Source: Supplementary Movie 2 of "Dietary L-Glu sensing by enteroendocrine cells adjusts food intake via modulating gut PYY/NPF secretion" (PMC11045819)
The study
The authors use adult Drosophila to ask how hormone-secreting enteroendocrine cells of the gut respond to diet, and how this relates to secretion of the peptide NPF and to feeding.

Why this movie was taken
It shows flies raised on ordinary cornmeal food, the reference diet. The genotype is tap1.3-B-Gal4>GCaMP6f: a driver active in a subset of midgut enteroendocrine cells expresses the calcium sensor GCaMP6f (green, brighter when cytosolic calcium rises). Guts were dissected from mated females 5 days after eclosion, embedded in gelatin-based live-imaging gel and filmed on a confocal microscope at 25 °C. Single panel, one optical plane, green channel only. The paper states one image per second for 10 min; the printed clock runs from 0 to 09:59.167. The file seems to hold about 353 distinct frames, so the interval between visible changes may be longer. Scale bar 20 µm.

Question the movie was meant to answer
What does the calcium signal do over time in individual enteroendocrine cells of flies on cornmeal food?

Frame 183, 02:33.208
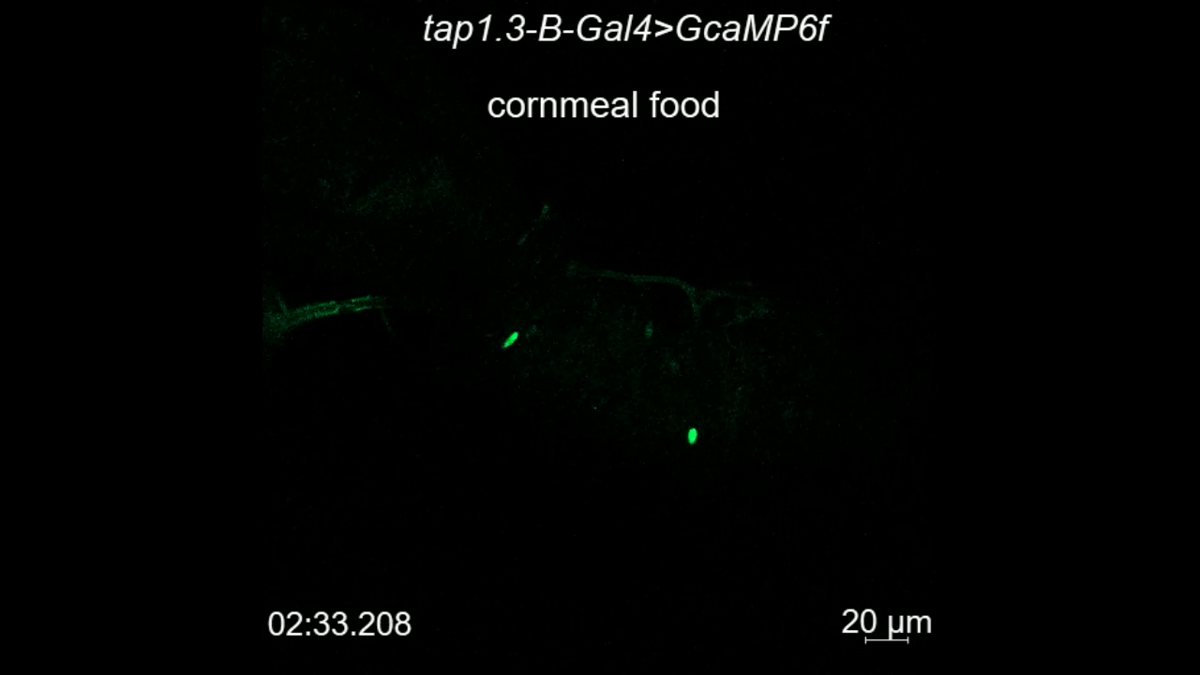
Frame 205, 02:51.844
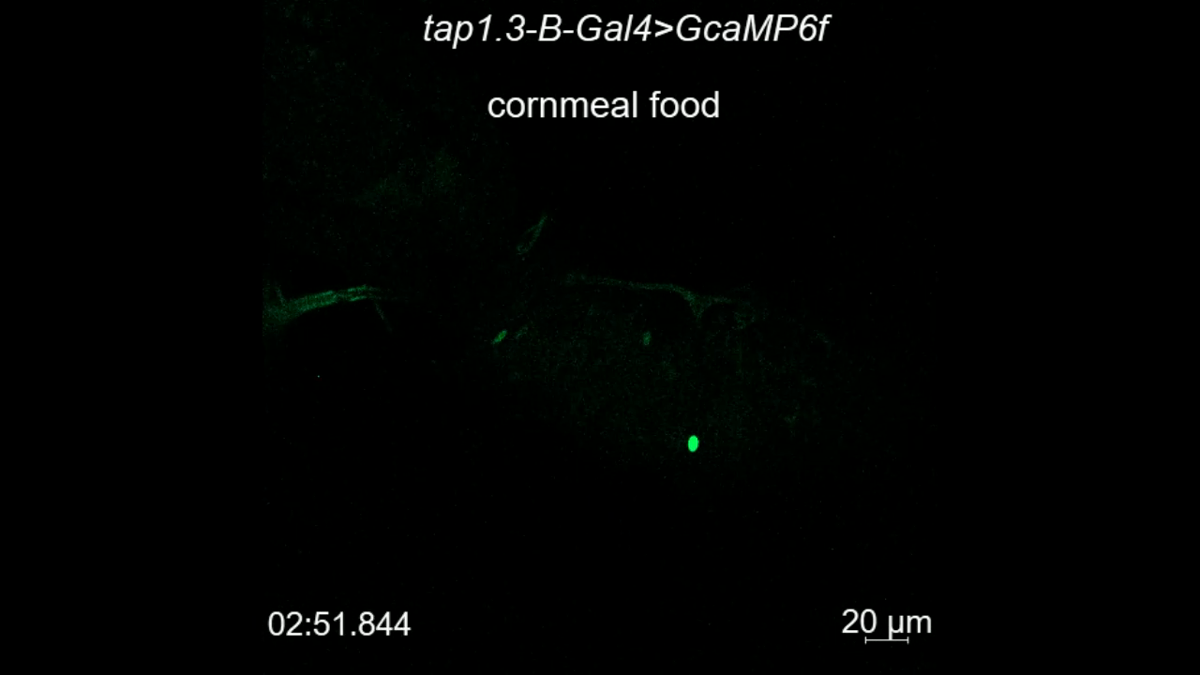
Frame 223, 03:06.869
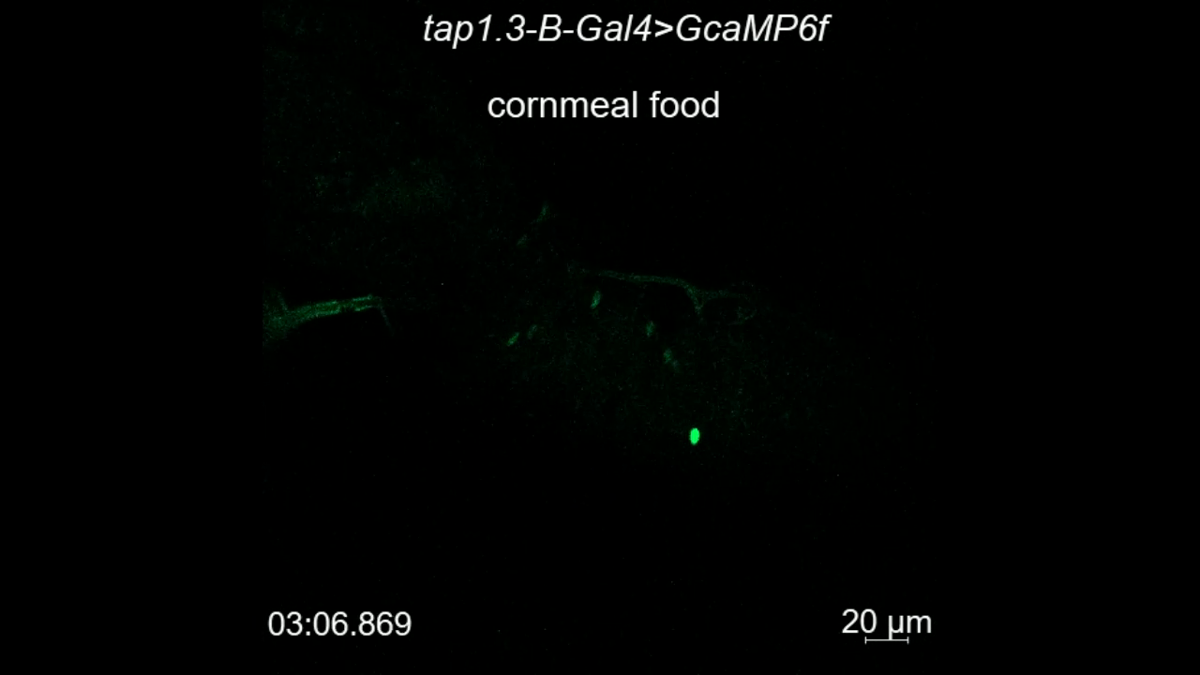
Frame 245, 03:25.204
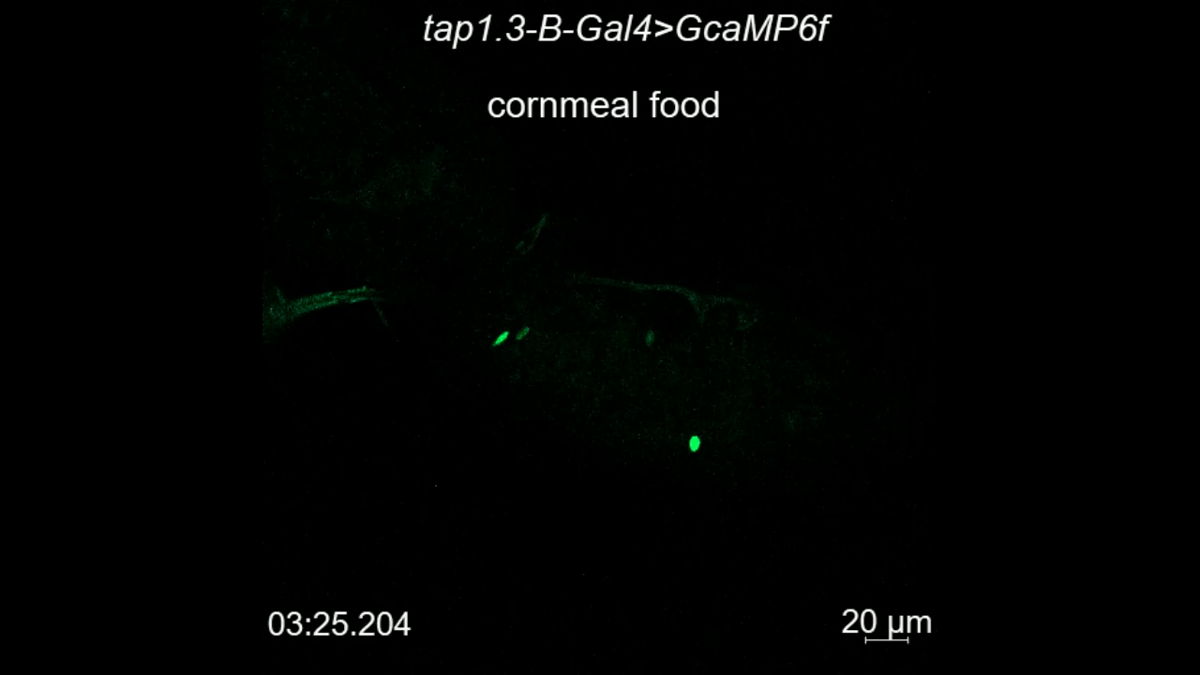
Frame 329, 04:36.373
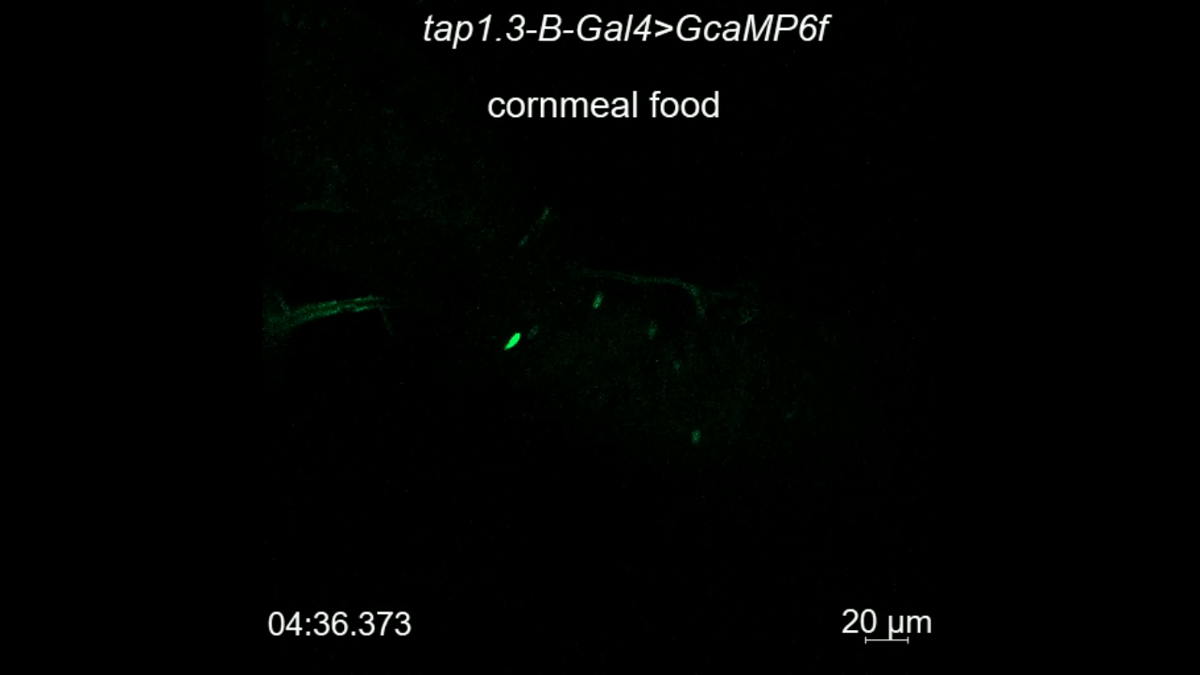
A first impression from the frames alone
One enteroendocrine cell fires preferentially just after abrupt gut shifts, while its adjacent partner and the lowest cell do not. Seen, with timings from the notes: five of the outer cell's eight later rises (02:33, 05:48, 06:36, 08:51, 09:48) come with or within about 4 s after an abrupt tissue shift. The partner stays faint in the same plane each time, and no rise of the most active lowest cell follows a shift so closely. At 08:51 and 09:48 most of the movement is over about 3 s before the flare, which weakens a focus explanation. Established: a Piezo-dependent response to gut stretch has been described in the fly midgut lineage. Inference: this cell may be mechanosensitive, so ongoing peristalsis would shape hormone signalling without nutrient input. Caveats: the pattern was noticed afterwards, most of the roughly 14 shifts evoke nothing, and this is one cell in one gut.

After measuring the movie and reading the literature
One gut hormone cell flares around gut contractions
In one dissected fly gut, five of eight calcium flares in one hormone cell began within about four seconds of a gut contraction starting, more than chance predicts, but most contractions gave no flare, a second control gut gives only borderline support, and whether movement causes the flares was not tested.

What is missing comes first: nobody stretched this gut, stopped its contractions or altered Piezo, and the movie has no red reference. A mechanical cause is therefore untested.

The gut is not still. About every 40 s it contracts abruptly, shifts by a few micrometres, holds and relaxes. I found 14 contractions by registering tissue that excludes the cell pair. The outer cell flares eight times after its initial activity. Five of eight flares begin 0-3.4 s after a contraction starts; moving the flares around the clock predicts fewer than one (p=0.0015). Six or seven of eight begin while tissue is displaced, depending on how posture is measured. The lowest cell has none of five rises in that window and the partner none of two; four other cells pooled give 1 of 14, which is chance. The first reader's counts are right, but in two of the five cases flare and movement share one frame, and at 09:48 movement was still going on.

Much speaks against a simple trigger. Only 5 of 14 contractions start a flare from quiet. One flare arises in a still gut and two come about 12 s after onset. The window was chosen after seeing the data, on eight events in one cell.

A focus artefact is unlikely. The quiet cell is no brighter when contracted (49.5 against 54.3), yet flares reach about 240, and they fade smoothly while the gut moves back.

In Movie 4, another cornmeal control contracting every 24 s, one of five cells starts 7 of 10 flares at or in the image after contraction onset (p=0.051), while its neighbour does not. Time resolution there is 4.35 s, a third cell tends to fire when relaxed, and all cells pooled show no clear excess (16 of 37 against 13.4). Movie 3 has too few rises. Movie 5 shows no excess but is unreliable because cells leave the windows. Movies 6 and 7 barely move.

The best reading, about 0.6 likely, is a real link between contraction and flare timing in this one cell. Stretch, or a transmitter released with contraction, could make it; luck in picking the best-looking cell remains about one in three.

The source paper counts peaks per cell and, in the parts I read, never relates them to movement; Fig. 5 and Extended Data Fig. 8 were not opened. The nearest paper opened describes the same oscillations but damped contraction. Mechanosensitive gut hormone cells are known in mammals (abstracts). The authors' tdTomato recordings could test this: align the ratio to contraction onset in every gut, then repeat with isradipine.

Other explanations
1. Chance plus selection of the best cell (about 0.35). For: eight events, one of about eleven regions, window chosen afterwards, Movie 4 only p=0.051 in one of five cells, no pooled excess. Against: about 0.017 after Bonferroni in Movie 2.
2. Focus or motion artefact (about 0.05). For: 4-9 µm movement in a single optical plane, no red reference. Against: no posture effect on quiet brightness, 9 of 14 contractions give no brightening from quiet, flares outlast the return movement, one flare starts in a still gut, the partner stays faint in the same plane. Ratio recordings of other guts with tdTomato show similar peaks.
3. Common driver, for example a transmitter that both contracts muscle and excites the cell (about 0.2). For: flare and shift share a frame twice. Against: neighbours do not respond. Not separable here.
4. The cell's calcium triggers or prolongs contraction (under 0.1). For: fly enteroendocrine DH31 promotes gut contraction (PMC2933646, abstract); order unresolved in two events. Against: no outer-cell rise falls in the 10 s before any onset; contraction length is no different with or without a flare (11.0 against 9.2 frames, p=0.50).

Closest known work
Nearest paper opened: PMC9450890 (passages). Same: adult fly midgut ex vivo, enteroendocrine cells with single-cell calcium oscillations. Differs: muscle contraction was reduced with isradipine and no timing to contraction appears in the passages read. Left as new: the timing of one such cell's flares relative to spontaneous contraction. It cites He et al. 2018 for Piezo-dependent mechanically induced calcium in a stem-cell subpopulation; that paper could not be opened.
Abstracts only: PMC7920550, Piezo neurons sense distension of fly gut and crop; PMC2933646 and PMC6138423, enteroendocrine DH31 drives contraction, the opposite direction; PMC6340920 and PMC10877011, reviews of mechanosensitive mammalian gut epithelium and enterochromaffin or enteroendocrine cells.

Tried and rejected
Focus explanation: quiet brightness by posture shows no effect. Calcium prolonging contraction: no difference. A general effect on all cells: pooled counts give no excess in Movies 2 and 4. First partner measurement was contaminated by the outer cell entering a fixed window, replaced by a window tied to the outer cell. Automatic partner detection missed or delayed a rise visible at about k40 in the kymograph (scored k42). Movie 5 counts are unreliable: cells appear in and vanish from windows with posture. One Movie 4 rise attributed to cell A belongs to its neighbour. The first registration script failed and was rewritten.

